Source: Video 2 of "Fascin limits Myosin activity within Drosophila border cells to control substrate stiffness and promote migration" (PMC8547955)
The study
The authors use Drosophila egg chambers (follicles), in which a group of border cells migrates collectively between the large nurse cells to the nurse cell-oocyte boundary during Stage 9. They test how the actin-bundling protein Fascin relates to Myosin in the border cells and in the nurse cells they move on.

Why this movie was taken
It is the mutant half of a pair; Video 1 is the heterozygous control. It shows a live, dissected Stage 9 follicle lacking Fascin (fascin sn28/sn28; MRLC-GFP/+) embedded in agarose. The single grey channel is GFP-tagged Myosin regulatory light chain (MRLC, Spaghetti Squash) under its endogenous promoter; brighter means more MRLC-GFP. Frames are maximum projections of 2–5 confocal slices, one every 30 s, with a printed clock from 0 to 3180 s; brightened for display. Scale bar 20 µm. The caption says anterior is to the right, but the related figure says migration is to the right, which would put anterior on the left, so orientation is uncertain.

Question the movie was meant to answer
How does MRLC-GFP on the border cell cluster behave over time in a follicle without Fascin?

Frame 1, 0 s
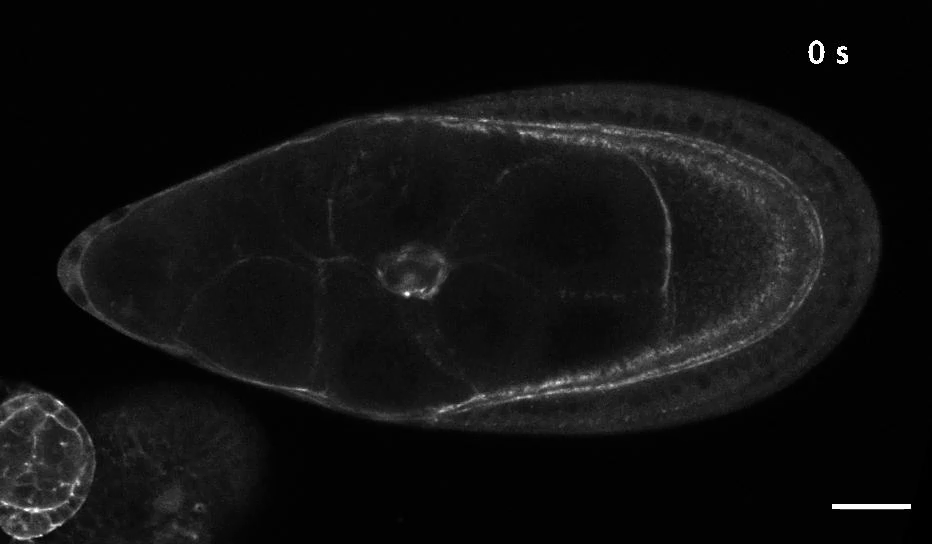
This is a Stage 9 egg chamber, in which border cells squeeze as a cohesive cluster between the germline nurse cells to reach the oocyte. The cluster normally carries non-motile polar cells at its centre, and the outer border cells extend protrusions, adhere to the nurse cells and pull forward. Non-muscle myosin II, reported here by MRLC-GFP, contracts cortical actin. In other studies it helps round the cluster, retract protrusions and resist nurse cell compression, while nurse cell cortical tension sets how stiff the path is. Fascin, which bundles actin, is missing from both tissues, so the movie asks how myosin on the cluster behaves without it.

The oocyte, capped by columnar follicle cells, settles the orientation: posterior is to the right, so the cluster should travel rightward. It is already detached and a little over halfway along its path, with roughly 55 µm left to the oocyte. It is compact, with no obvious long protrusion. MRLC is enriched unevenly around its periphery, most intensely at a spot on one flank, and some lies inside. Nurse cell borders carry much less signal than the nurse cell–oocyte boundary or the cortex and apical surfaces where oocyte meets follicle cells. One frame cannot show whether the cluster's myosin is stable or pulsing, nor whether loss of Fascin changed its level.

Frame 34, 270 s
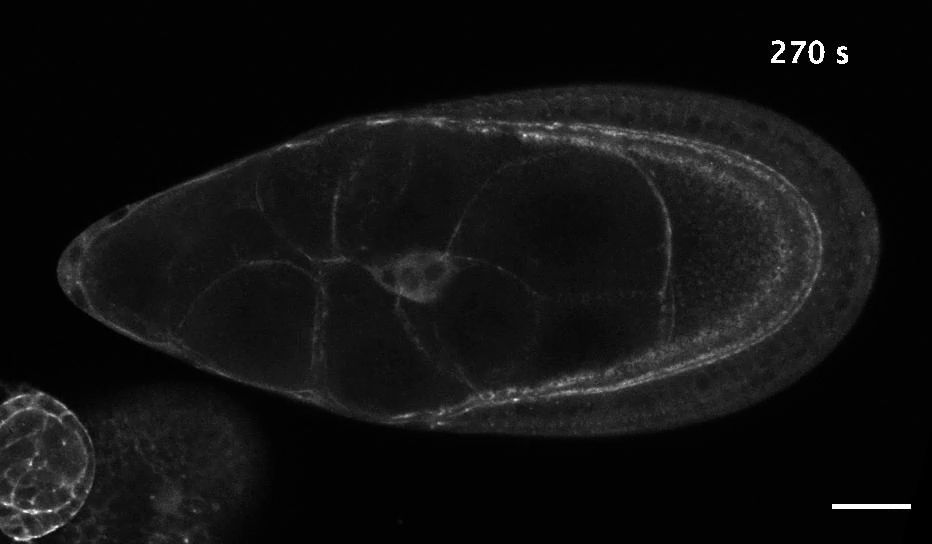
The border cell cluster stays lodged at the junction where several nurse cells meet, its front advancing no more than 1–2 µm, too little over 4.5 minutes to call stalled. Its MRLC, however, goes from patchy cortical accumulation to a mostly diffuse distribution: the intense flank spot and neighbouring patches persist through the first 90 s, fade by about 180 s, and leave even cytoplasmic signal surrounding dark nuclei. The outline changes too, from rounded to angular, with corners drawn into the seams between nurse cells.

Both changes would fit myosin leaving the cortex as contraction relaxes, letting the cluster conform to its neighbours. But nurse cell borders sharpen and border cell nuclei come into view at the same time, so the imaged plane has probably shifted deeper or shallower through the cluster. The loss of patches therefore cannot yet be read as myosin turnover, nor the brighter borders as rising nurse cell tension. Reappearance of foci in a steady plane would be better evidence for pulsing.

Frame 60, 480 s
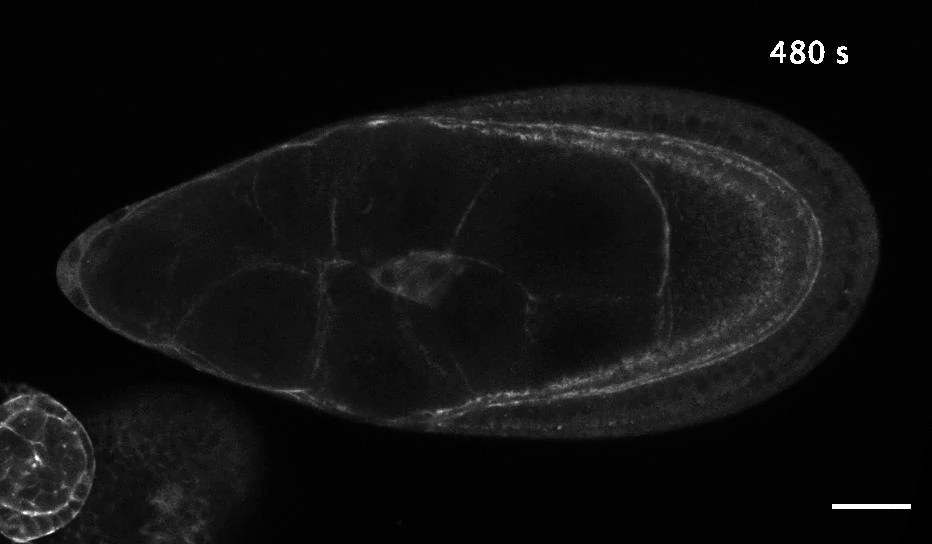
The border cell cluster makes no clear net advance over these 3.5 minutes but keeps reshaping against the nurse cells. Its body stays at the same junction, while its oocyte-facing corner draws out by roughly 1–2 µm along the seam ahead and the cluster becomes slightly longer and more wedge-shaped. This could be a short, broad protrusion, or passive moulding into the gap; without a membrane or F-actin marker the two cannot be separated.

MRLC remains largely diffuse in the border cells, with only faint edge enrichment, and no focus as intense as the initial flank spot returns. That offers no support for rapid pulsing over this interval, although a focus outside the imaged slices would be missed. The plane is still drifting: a junction between posterior nurse cells comes into view while other nurse cell borders fade. The nurse cell–oocyte boundary keeps its strong MRLC, so there is no sign of a follicle-wide loss of cortical myosin.

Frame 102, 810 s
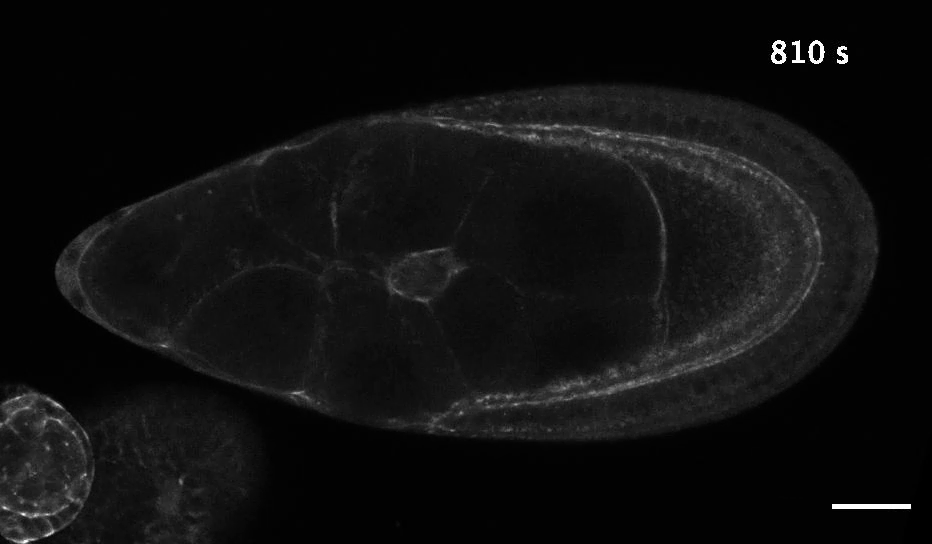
The border cell cluster recruits MRLC back to its cortex, first at the rear, then around most of its edge, and pulls its rear in. The trailing tip begins to brighten at 540 s, carries a sharp focus by 570 s and peaks at 630–690 s, so its intensity more than doubles in under two minutes. The focus broadens into a rear crescent at 720–780 s and has faded by 810 s, when MRLC outlines much of the cluster, including its oocyte-facing corner.

The tapered rear draws in by about 3–4 µm from 540 s onward, together with the rise of the focus, while the front gains no more than about 1 µm, making the body shorter. This fits myosin contracting the trailing cortex, with little forward gain. Without Fascin, cortical myosin can therefore still assemble quickly, but this accumulation lasts about four minutes before it disperses. Nurse cell seams ahead fade, so focal drift could contribute to the outline, though it would not readily explain a focus and a retraction confined to the rear.

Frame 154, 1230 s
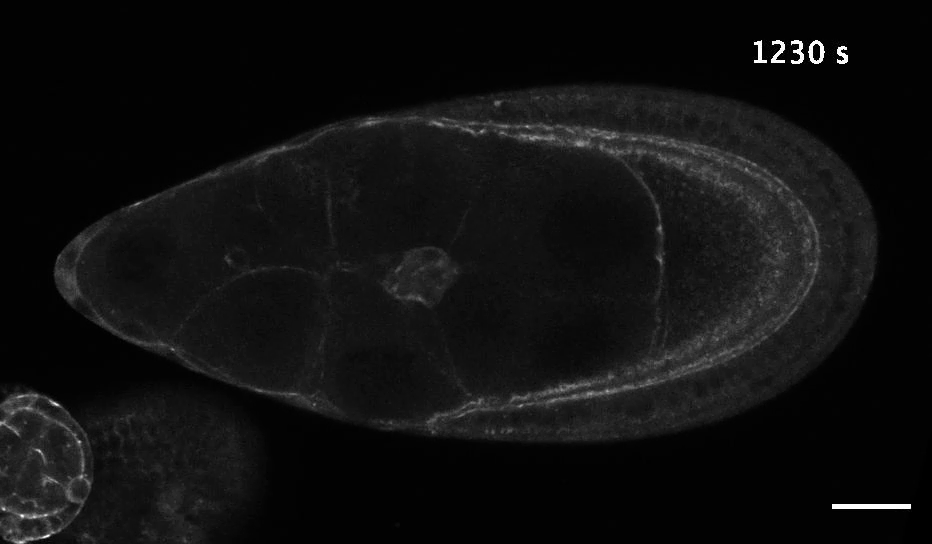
The border cell cluster still makes no net advance over these seven minutes, although its outline and MRLC pattern keep changing. Its body remains at the same nurse cell junction, and the pointed oocyte-facing corner draws back by about 2 µm, leaving a blunter, irregular front. Any gain from that extension is therefore lost.

MRLC outlines the cluster as a rim for several minutes. By 1140–1230 s the rim is less continuous, with patches and short lines inside the cluster and a stronger stretch along one flank, brightest at about 1200 s. Myosin may be shifting between the outer cortex and contacts within the cluster, where border cells meet each other and the polar cells. A different slice through the cluster could look the same.

Focal drift is again evident: a ring about 5 µm wide, probably a ring canal joining germline cells, emerges among the anterior nurse cells. The slow changes fit gradual myosin redistribution better than brief pulses, but do not establish it.

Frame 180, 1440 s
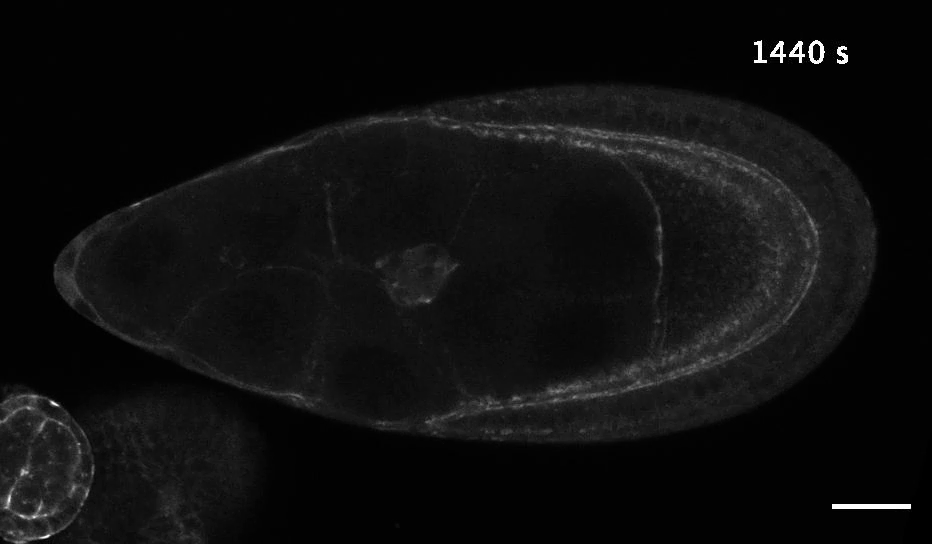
The border cell cluster again makes no net advance. Its rim-like MRLC breaks up into a dimmer, more diffuse signal with a few strong accumulations at the edge, while its outline returns to an angular shape. The rim and internal lines persist through about 1290 s, with a focus on the rear flank at 1290–1320 s. The rear then tapers into the seam behind from about 1350 s, and by 1440 s it reaches roughly 2 µm farther back, while the oocyte-facing corner sharpens without gaining ground. MRLC patches remain at the rear tip and front corner, and the brightest, on one flank, has lasted since about 1290 s.

This partly resembles the earlier diffuse, angular state, but the surviving flank patch shows that myosin has not left the whole cortex. The cluster could be alternating over many minutes between a contracted cortex and a relaxed one that nurse cells can mould, although one partial recurrence does not establish a cycle. The ring canal and several nurse cell seams fade, so a shifting plane could produce part of this.

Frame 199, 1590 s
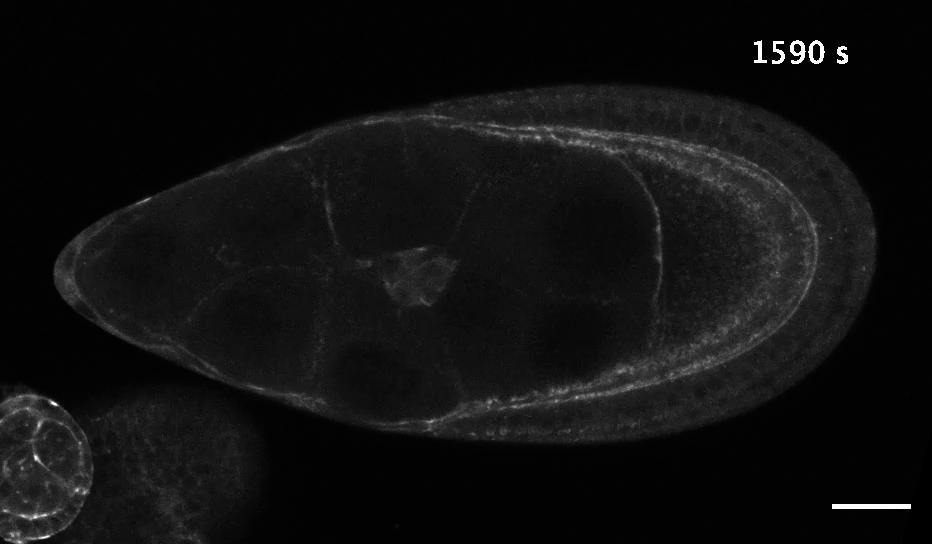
The border cell cluster still gains no ground: its oocyte-facing corner stays where it was while the body becomes wedge-shaped, with one flank flattened and the opposite flank narrowed to a point. The flattened flank forms a discrete MRLC focus, which appears at about 1500 s, peaks at 1560 s and is already weakening at 1590 s. Myosin can therefore still build and begin to fall within about 90 s without Fascin. The patch on the opposite flank persists through the whole interval, so short-lived and long-lived accumulations coexist on the same cortex. By 1590 s thin lines also cross the cluster, probably contacts between border cells.

From 1560 s a short MRLC-rich strand, about 4 µm long, lies behind the cluster in the seam leading back to the nurse cell junction and brightens steadily. It could be a trailing process not yet retracted, or nurse cell cortex in that seam; MRLC alone cannot tell them apart.

The ring canal holds a steady, faint signal, so a large change of focal plane is unlikely to explain the flank focus. This is one event, too little to show regular pulsing.

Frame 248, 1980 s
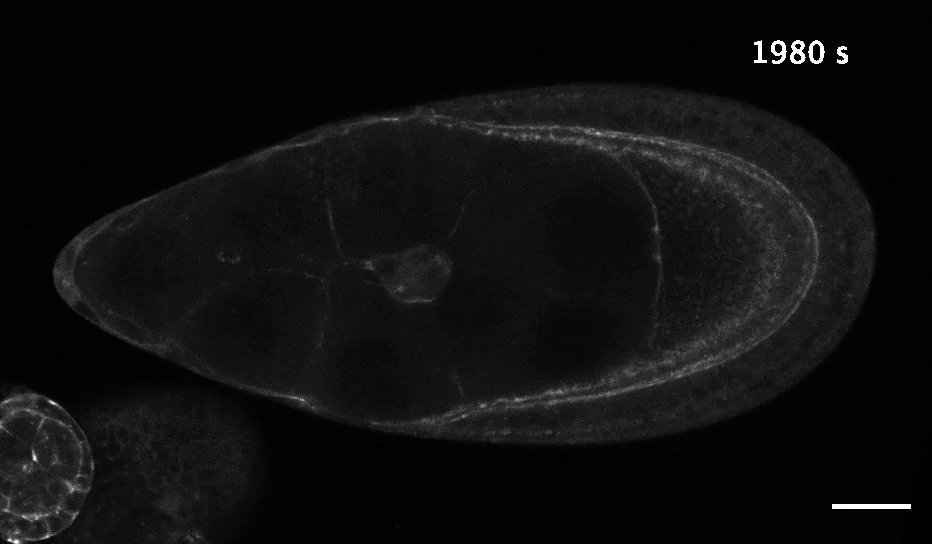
The border cell cluster remodels from a wedge into a teardrop, again without advancing, as MRLC gathers at both of its ends. A focus condenses on the strand behind, peaks at 1680–1770 s and fades by about 1860 s; a second at the oocyte-facing corner rises and falls over nearly the same period. Such matched timing could mean tension along the whole cluster, or a shared change in what the slices capture. A spot inside the cluster follows, brightest near 1860 s, and a flank patch persists throughout, so myosin redistributes over minutes.

The rear draws into a taper that joins the strand by about 1830–1860 s, while the oocyte-facing corner loses about 1 µm and rounds off by 1980 s as its focus disappears. The continuity makes a trailing process the likelier identity for the strand, although nurse cell cortex could still contribute. A rear still held in the seam would help explain the lack of progress, but adhesion and tension are not measured here.

The ring canal stays visible, though changes in some nurse cell seams show that slight focal drift remains.

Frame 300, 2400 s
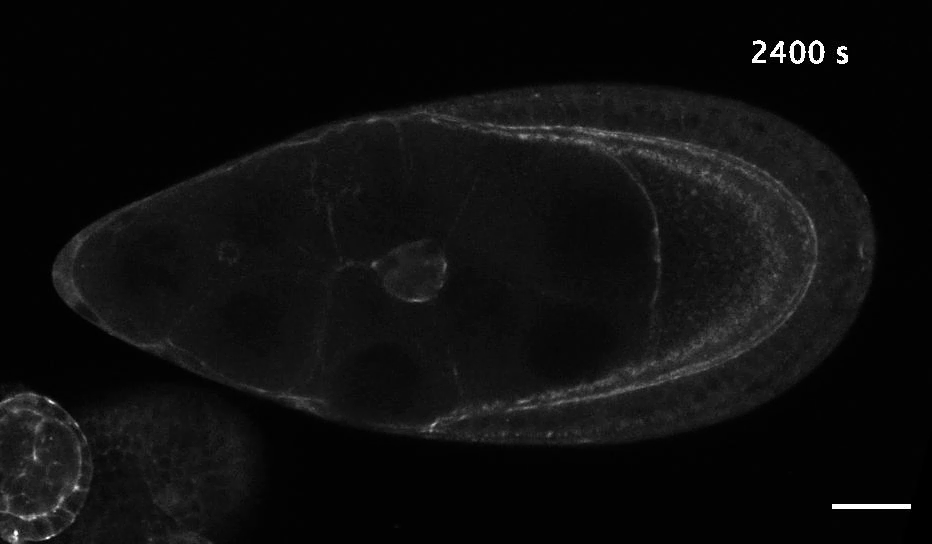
The border cell cluster goes from a teardrop to a compact, rounder body with a short rear point, but still gains no ground. Its rear taper shortens and fills out between about 2100 and 2400 s, while the front holds its place, leaving roughly 52–53 µm to the oocyte. Control clusters in other work move at about 0.65 µm per minute [PMC7200163] and the paired heterozygous cluster at about 0.55, so 40 minutes almost in place looks like a real stall in this follicle.

MRLC marks the rear tip, where the body meets the strand in the seam behind, most strongly at 2040–2100 s and again from about 2220 s. It persists along one flank throughout these seven minutes, while the oocyte-facing edge brightens at about 2160 s and 2400 s. This favours long-lived cortical myosin, perhaps helping to round the cluster. The strand still reaches the rear tip, so the trailing connection has not clearly released, though it could partly be nurse cell cortex.

Because the ring canal stays visible throughout, a large focal shift is unlikely, but an anterior nurse cell seam fades, so slight drift may contribute to the rounder outline.

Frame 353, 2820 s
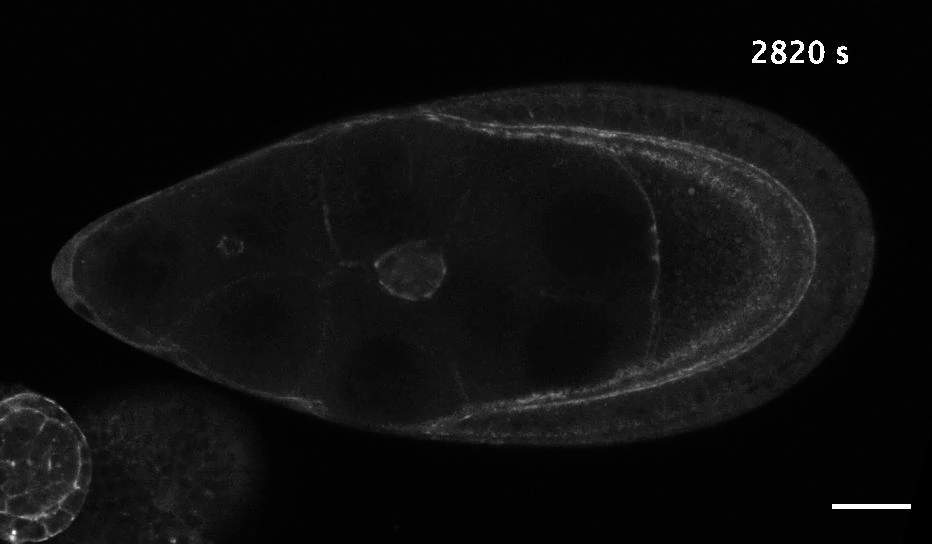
The border cell cluster remains stalled, now for about 47 minutes: its front gains no measurable ground and still sits roughly 53 µm from the oocyte. Its body turns mildly angular around 2610–2730 s, then ends rounded again, so the cells keep deforming without converting that into travel.

MRLC evens out along the flank, where one strong patch breaks into smaller ones, but the rear-tip focus dims to about 2760 s and then strengthens again by 2820 s. A patch on the oocyte-facing edge also waxes and wanes, brightest near 2640 s. These accumulations stay in the same places for several minutes, with no brief, intense flash in this interval. This suggests that myosin is maintained or re-recruited at preferred cortical sites. The strand in the seam behind is still present and meets the rear tip; neighbouring seams change too, so small variations in it may be drift.

The young follicle's internal MRLC focus is bright around 2430–2520 s, then breaks up, so germline structures there are moving or remodelling. The ring canal and nurse cell–oocyte boundary persist, arguing against general tissue collapse as the cause of the stall.

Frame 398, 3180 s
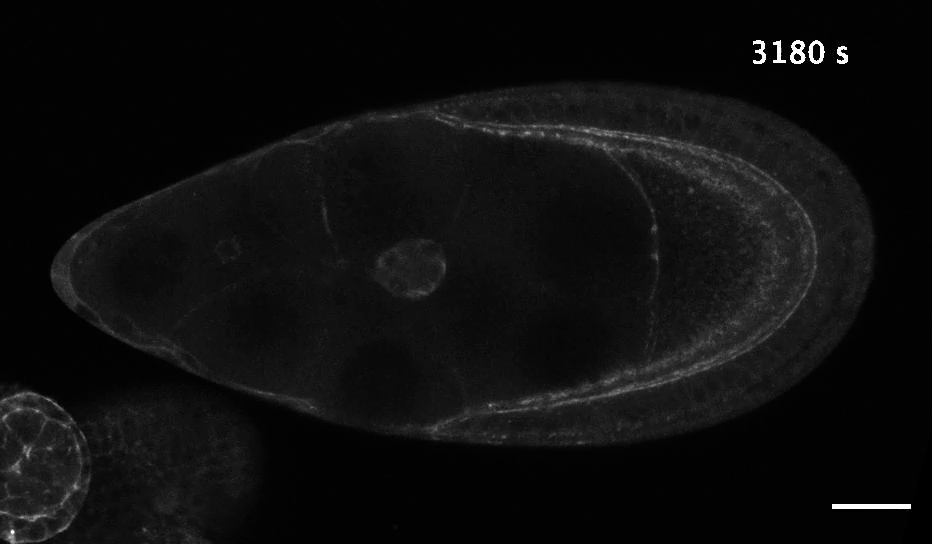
The border cell cluster ends the movie still stalled, its front about 53 µm from the oocyte and its body much the same size. The rear-tip focus fades by about 2910 s and the rest of the rim becomes patchier, with diffuse signal around dark nuclei, but one flank keeps its MRLC patch to the end. The strand in the seam behind becomes nearly undetectable. Several nurse cell seams and the nurse cell cytoplasm dim too, so slight drift or bleaching may contribute. If the strand was a tether and has released, the cluster gained nothing in the following minutes, which weakens the idea that a held rear explains the stall.

Over 53 minutes, MRLC patches form, persist and disperse while the cluster repeatedly changes shape without useful travel. Without Fascin, myosin still reaches the cortex and a focus can form in a minute or two, but many then last for several minutes. The paired heterozygous cluster shows more and shorter-lived puncta as it migrates, so persistence looks abnormal here, from one follicle of each kind. Because nurse cells also lack Fascin, a changed path could contribute to the stall.

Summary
Border cells travel as one cluster by gripping and squeezing between nurse cells. Myosin II probably tensions the cluster's cortex, while nurse cell tension affects how hard the path is to open. In this follicle lacking Fascin in both tissues, the cluster begins detached, about 54 µm from the oocyte. It ends about 53 µm away, a difference explained by slight movement of the nurse cell–oocyte boundary, so it makes no useful advance in 53 minutes. The paired heterozygous cluster covers about 29 µm in 52 minutes.

The cluster's shape stays active. It is rounded at 0 s, angular from 270 s, shorter as its rear draws in by 810 s, angular again at 1440 s, a teardrop near 1980 s and rounder from 2400 s. MRLC shifts from intense patches (0 s) to diffuse (240–480 s), a rear focus then rim (570–810 s), a dim cortex with one strong flank patch (1440 s), a brief focus on the opposite flank (1500–1590 s), foci at both ends (1650–1800 s), then rear-tip, front and flank patches (2400–2820 s), of which the flank patch lasts to 3180 s. Focal drift contributes to some changes, and late dimming may include bleaching.

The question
Without Fascin, MRLC still reaches the border cell cortex and can accumulate quickly: the rear focus more than doubles within two minutes (540–630 s), and a flank focus rises and falls within about two (1500–1620 s). Many accumulations then persist: the rear focus for about four minutes, the later rear-tip focus, with dips, for over nine (2280–2850 s), and one flank patch for more than ten. There is no regular cycle of flashes.

In the paired heterozygote, puncta appear more often and vanish sooner. Counted in the same way, about 40–50% of foci here last at least two minutes, against 12–17% there, and the difference survives when image noise is added to the mutant. So the movie answers the question: MRLC is dynamic without Fascin, but slower and more persistent. Limits remain. This is one follicle of each kind, the control cluster is moving, which shortens apparent lifetimes, and slices sampled every 30 s can hide or mimic foci. MRLC-GFP reports position, not activity, and border cell and nurse cell causes of the stall cannot be separated.

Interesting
1. The cluster starts level with the anterior edge of the columnar follicle cells, the usual sign of on-time migration [PMC10811798], so it had not fallen behind before it stalled. Follicle length stays near 209 µm, but the heterozygote's length is equally flat while its cluster travels, so an unchanged length does not show that development paused. The stall therefore looks more specific to migration, or to this preparation. Moderate confidence; track both edges in more live pairs with a viability dye.

2. The rear contracts without moving the front. As the rear focus forms, the rear edge draws in about 3.5 µm (510–810 s), while the front gains about 1 µm at most and then loses it. In other work contractile force at the rear helps clusters move [PMC6718686]; here it may lack a front that can extend or hold. Moderate confidence; image F-actin or membrane with MRLC and cut the rear focus by laser. Nurse cell pressure at a seam is a poor explanation for the flank patches: the seam is clearest when that flank is diffuse (240–480 s) and nearly invisible when it is bright (2400 s).

3. Two MRLC beads about 7 µm apart stand on the nurse cell–oocyte boundary from about 900 s, with a dimmer gap between them. They stay in place to the end. They are probably the rim of a nurse cell–oocyte ring canal seen in profile as the plane drifts, not myosin clustering along the membrane; the heterozygote shows a similar pair. Moderate confidence; a ring canal marker and full volumes would settle it. The rest of the boundary loses more signal than nurse cell cytoplasm, which bleaching alone does not easily explain.

